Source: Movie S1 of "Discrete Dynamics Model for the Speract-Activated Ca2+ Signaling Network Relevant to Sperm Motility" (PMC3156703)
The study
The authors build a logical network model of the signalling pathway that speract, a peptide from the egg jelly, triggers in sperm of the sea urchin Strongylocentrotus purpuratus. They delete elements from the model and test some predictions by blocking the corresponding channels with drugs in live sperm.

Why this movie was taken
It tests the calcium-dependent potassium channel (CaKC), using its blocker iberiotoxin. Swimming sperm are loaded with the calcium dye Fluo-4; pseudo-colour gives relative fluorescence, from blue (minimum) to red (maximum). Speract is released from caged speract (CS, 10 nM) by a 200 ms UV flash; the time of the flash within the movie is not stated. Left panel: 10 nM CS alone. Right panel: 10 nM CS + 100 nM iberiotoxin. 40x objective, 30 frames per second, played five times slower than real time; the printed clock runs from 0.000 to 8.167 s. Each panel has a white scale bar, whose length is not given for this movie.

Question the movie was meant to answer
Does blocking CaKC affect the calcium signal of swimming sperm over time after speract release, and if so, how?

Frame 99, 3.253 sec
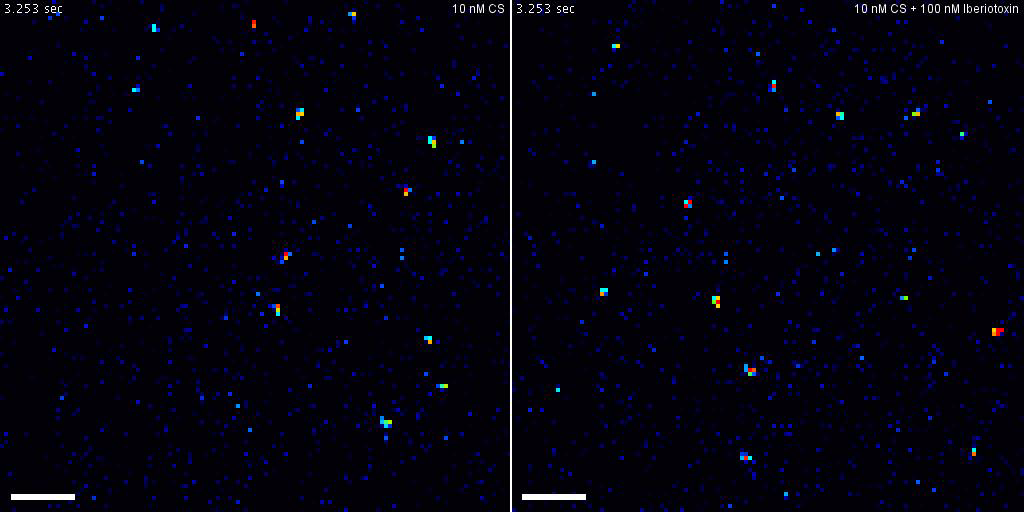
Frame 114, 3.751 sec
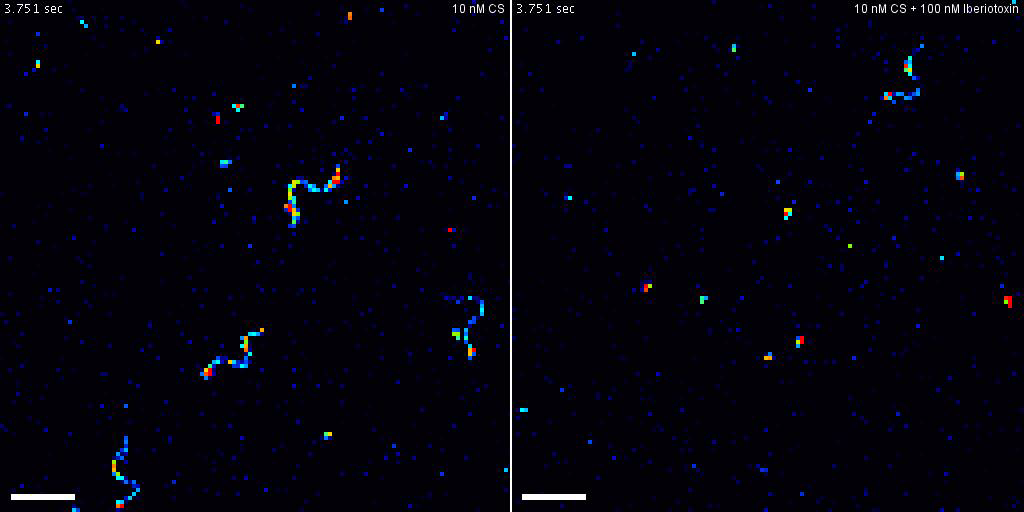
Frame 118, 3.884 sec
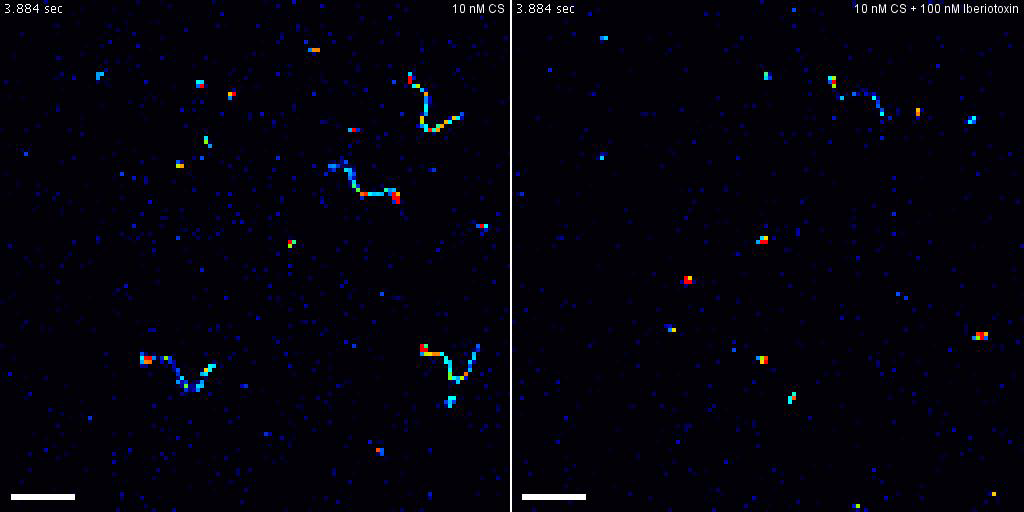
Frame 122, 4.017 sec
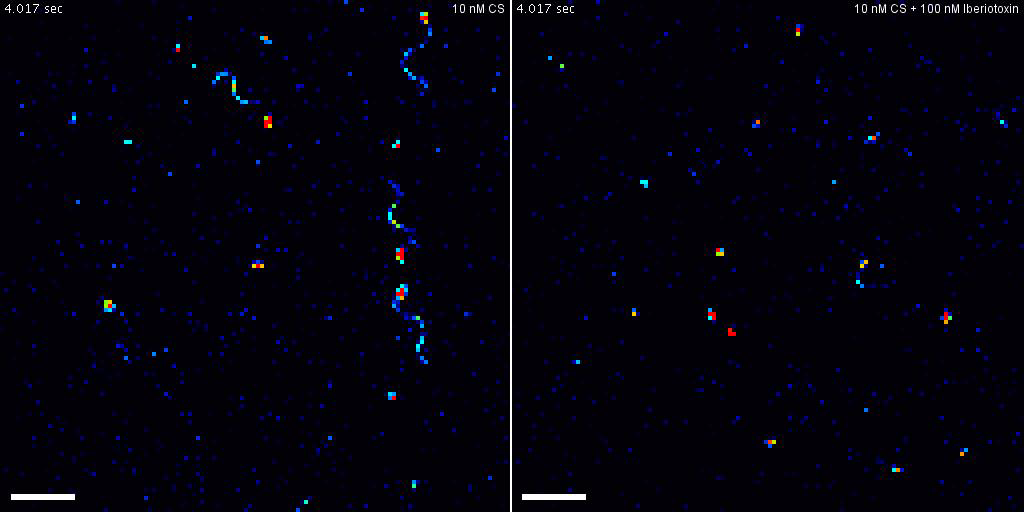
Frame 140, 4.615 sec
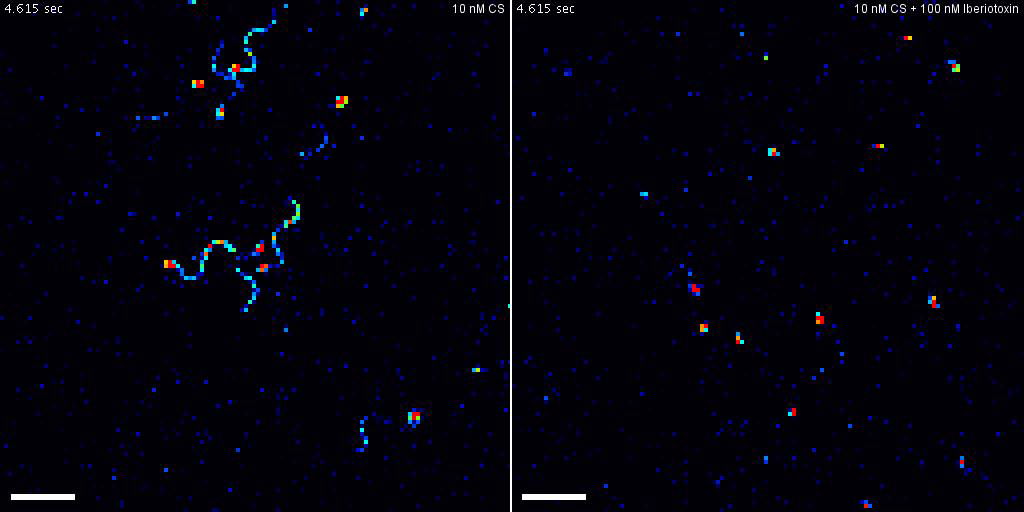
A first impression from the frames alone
Iberiotoxin already cuts the number of responders in the first calcium pulse, before calcium-activated feedback should matter. Seen: from 3.52 s to about 4.0 s roughly six control flagella light, but only one treated flagellum clearly does (3.69 s), with a short arc in a second at 4.02 s. The single early treated cell is not clearly delayed. Established: a calcium-activated potassium channel should open only after calcium enters, so pure feedback predicts a normal first pulse and impaired later ones. Inference: CaKC may already be partly open at rest and set how many calcium channels are available, or residual calcium may engage it during the first hyperpolarization. Alternatively the toxin may act on another channel, or the treated sperm may hold less dye in the flagellum. This gap is not covered by the repolarization-feedback reading.

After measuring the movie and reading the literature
Toxin-treated sperm rarely show first calcium flash
In one recorded field per condition, 7 tail calcium flashes appeared among about 10 untreated sperm in the first pulse but only 1 to 2 among about 11 to 17 sperm given a potassium-channel toxin; the authors had already described a weaker initial response and proposed a reason, and the cause is untested.

What cannot be shown comes first. There is one field per condition, no voltage recording, no second blocker and no dye calibration. The single treated sperm of Movie S2 has a first pulse as early and as large as control and loses only later ones. It was hand-picked, so it refutes a universal block but says nothing about how many cells respond.

Within this field the observation holds. Speract makes the flagellum hyperpolarize and then fire calcium pulses, each with a turn (established). After the flash at frames 92-98, 7 control flagellar events and 1 treated event appear in frames 107-122; at a lower threshold, 6 and 2. Nothing is detected before frame 107. About 10 control and 11 to 17 treated cells were counted just before. The contrast is strong at the main threshold (P=0.001-0.008) but softens to P=0.025-0.08 at the lower one, and to P=0.04-0.20 when late treated first pulses up to frame 133 are included. The counts are not matched cell by cell. So treated first pulses are both fewer early and, in part, staggered later; the first is not delayed.

Poor dye loading is an unlikely cause: dimming the control panel to 0.4 of its decoded value leaves all 7 events detectable, and heads are similarly bright. Treated sperm also keep circling, 6 of 7 tracks against 0 of 5 control. I give that limited weight, because control tracks were already less regular before the flash, 10 of 24 against 21 of 25. That prior difference also favours the rival that the two fields or samples were not equal. Treated heads brighten later, so speract probably arrived, at an unknown dose.

The explanation belongs to the source paper. It reports lower amplitude in Movies S1 and S2, suggests basal channel activity, and says blocking it would depolarize the cell and reduce the initial response. Figure 7B shows only fluctuations in five seconds. The 2017 follow-up keeps the lower calcium and adds CatSper to the model. I found no printed responder fraction, but the protocol text was unavailable.

What remains is small: whether the toxin changes how many cells respond rather than how strongly. Control events per cell match Figure 7B, treated ones fall below it, which suggests either an extreme field or that silent cells were left out of the plot. Scoring replicate fields with matched cells and a voltage dye would decide. Verdict: real difference in this field, mechanism already proposed by the authors, cause untested.

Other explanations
1. Different field, batch or speract dose (about 35%). For: n=1 field, panels already differ in swimming before the flash (10/24 vs 21/25 regular circles), treated loss exceeds Fig. 7B. Against: similar head numbers and brightness; treated heads brighten later (median 2099 to 3064), so some speract probably arrived, though drift is not excluded.
2. Toxin acts elsewhere, upstream of calcium entry (about 15%, not testable here, a possible mechanism within the drug effect).
3. Less dye in treated flagella, or focus (about 7%). For: pre-flash dim haze round heads 0.0015 vs 0.0023, and flagellar dye cannot be calibrated. Against: dimming test, fully lit treated flagella.
4. Pure feedback with a normal first pulse in every cell (about 5% for this field). For: the 1 treated cell of Movie S2. Against: field counts.

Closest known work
Nearest: PMC3156703 (source, opened). Same movie, lower amplitude, reduced initial response, basal-CaKC depolarization. Left as new: only a first-pulse responder count in one field.
PMC5484689 (opened in part): restates longer interval and lower average calcium with iberiotoxin and resolves it by adding CatSper; reports a calcium-activated potassium channel peptide in flagella. No responder fraction in the passages read.
PMC7067495 (passages opened): BK role inferred from altered periods, BK shapes calcium floor and period. No recruitment count in the passages read.
PMC4146467 (passages opened): niflumic acid and CaKC modelling.
PMC3789364 (abstract only): iberiotoxin inhibits the human sperm potassium channel; other species and stimulus.

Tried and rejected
Long tracking through the flash broke when control flagella lit, so no per-cell calcium trace is claimed. The first detector counted the scale bar, masked from a check. Illustrative Fisher totals in a check were assumed and are replaced by counted cells; a first attempt at that count crashed (second half). The swimming readout was dropped as strong evidence because the panels differed before the flash. Movie S2 may be a separate recording (6 saturated frames, 0.032 s step, against 7 and 0.033 s); not proven.

